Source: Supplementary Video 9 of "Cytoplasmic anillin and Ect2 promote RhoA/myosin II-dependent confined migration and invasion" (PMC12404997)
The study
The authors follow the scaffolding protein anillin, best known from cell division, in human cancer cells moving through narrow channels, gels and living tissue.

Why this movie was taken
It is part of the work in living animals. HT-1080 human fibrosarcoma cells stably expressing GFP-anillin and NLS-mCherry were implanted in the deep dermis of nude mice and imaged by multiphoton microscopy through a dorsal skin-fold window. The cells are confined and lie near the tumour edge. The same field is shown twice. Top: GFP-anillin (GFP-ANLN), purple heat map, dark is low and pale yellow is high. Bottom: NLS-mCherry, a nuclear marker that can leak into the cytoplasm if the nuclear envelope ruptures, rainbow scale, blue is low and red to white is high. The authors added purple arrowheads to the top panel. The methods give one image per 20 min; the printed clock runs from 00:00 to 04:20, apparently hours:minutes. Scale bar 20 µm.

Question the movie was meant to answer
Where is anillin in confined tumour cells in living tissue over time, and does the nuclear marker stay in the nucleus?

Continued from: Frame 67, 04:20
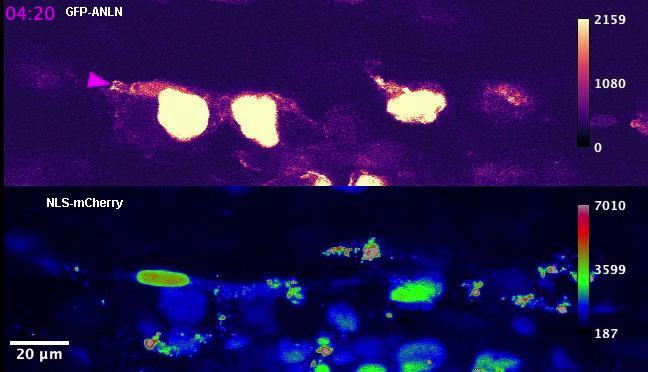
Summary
Anillin links RhoA, actomyosin, septins and membrane. In interphase, nuclear import normally keeps most of it away from the cortex. Here the marked, confined tumour cell keeps a second pool at its cortex, enriched at one end, with a fainter outline along the opposite process. That end begins as an irregular, bleb-like protrusion reaching about 10 µm past the nucleus (00:00) and draws in to a compact tip about 5 µm away (01:00). It then opens into hooks, and by 02:20 is again a thin tip 9–10 µm long. At 02:40 it shortens sharply as the nucleus moves about 6 µm toward the long process, roughly 5 µm of it the cell's own movement. The tip is long again by 03:20, and the nucleus then moves back about 7 µm toward it (by 04:20). The focal plane also shifts between 02:20 and 03:20, so some of this lengthening and shortening may be a tail leaving and re-entering view. Anillin therefore probably marks a repeatedly remodelled, contractile cortex. A fixed contractile rear is not supported, and whether this end leads or trails remains open. NLS-mCherry stays sharply nuclear, and no division is seen in this cell.

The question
The movie answers this partly. For the marked cell, location is clear: anillin is in the nucleus and at the cortex, concentrated at one end at every time point examined (for example 00:00, 00:40, 01:40, 02:20, 04:20). Its exact pattern and nuclear level change. NLS-mCherry remains bright and sharply bounded throughout, including after the large nuclear step at 02:40, and never matches the tip signal. Its cytoplasmic haze stays at about a fifth of the nuclear level or less and ends near a tenth, whereas in the study's own rupture example (Supplementary Video 7) it climbs from about a third to over half. Sustained rupture is therefore an unlikely source of cortical anillin. Brief, resealed leaks could be missed at 20 min intervals. One well-resolved cell, and neighbours that drift through focus, cannot establish how general this is.

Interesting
Nuclear GFP-anillin falls steadily from saturating at 00:00 to roughly half the display maximum by 03:20–03:40, then levels off, while NLS-mCherry in the same nucleus stays as bright or slightly brighter. Focus alone, which I favoured at times, should affect both reporters. Export, degradation or GFP bleaching could explain it. I am confident in the change and unsure of the cause. Test with full z-stacks, a bleaching control, photoconvertible anillin and export or proteasome inhibitors.

The nucleus moves away from the anillin-rich end, then back. The cell may be pulled between two anchored ends. I am fairly confident in the movement, less in the mechanism. Test by imaging every minute with matrix and myosin labels, then laser-cutting either end or depleting anillin.

A thin anillin-positive thread joins two strongly expressing cells (00:40–01:00), and part of it stays attached to one of them until about 02:00. It could be a retraction fibre, a tether or an old cytokinetic bridge. Confidence is low, given focus shifts. Test with membrane and midbody markers and lineage tracking.

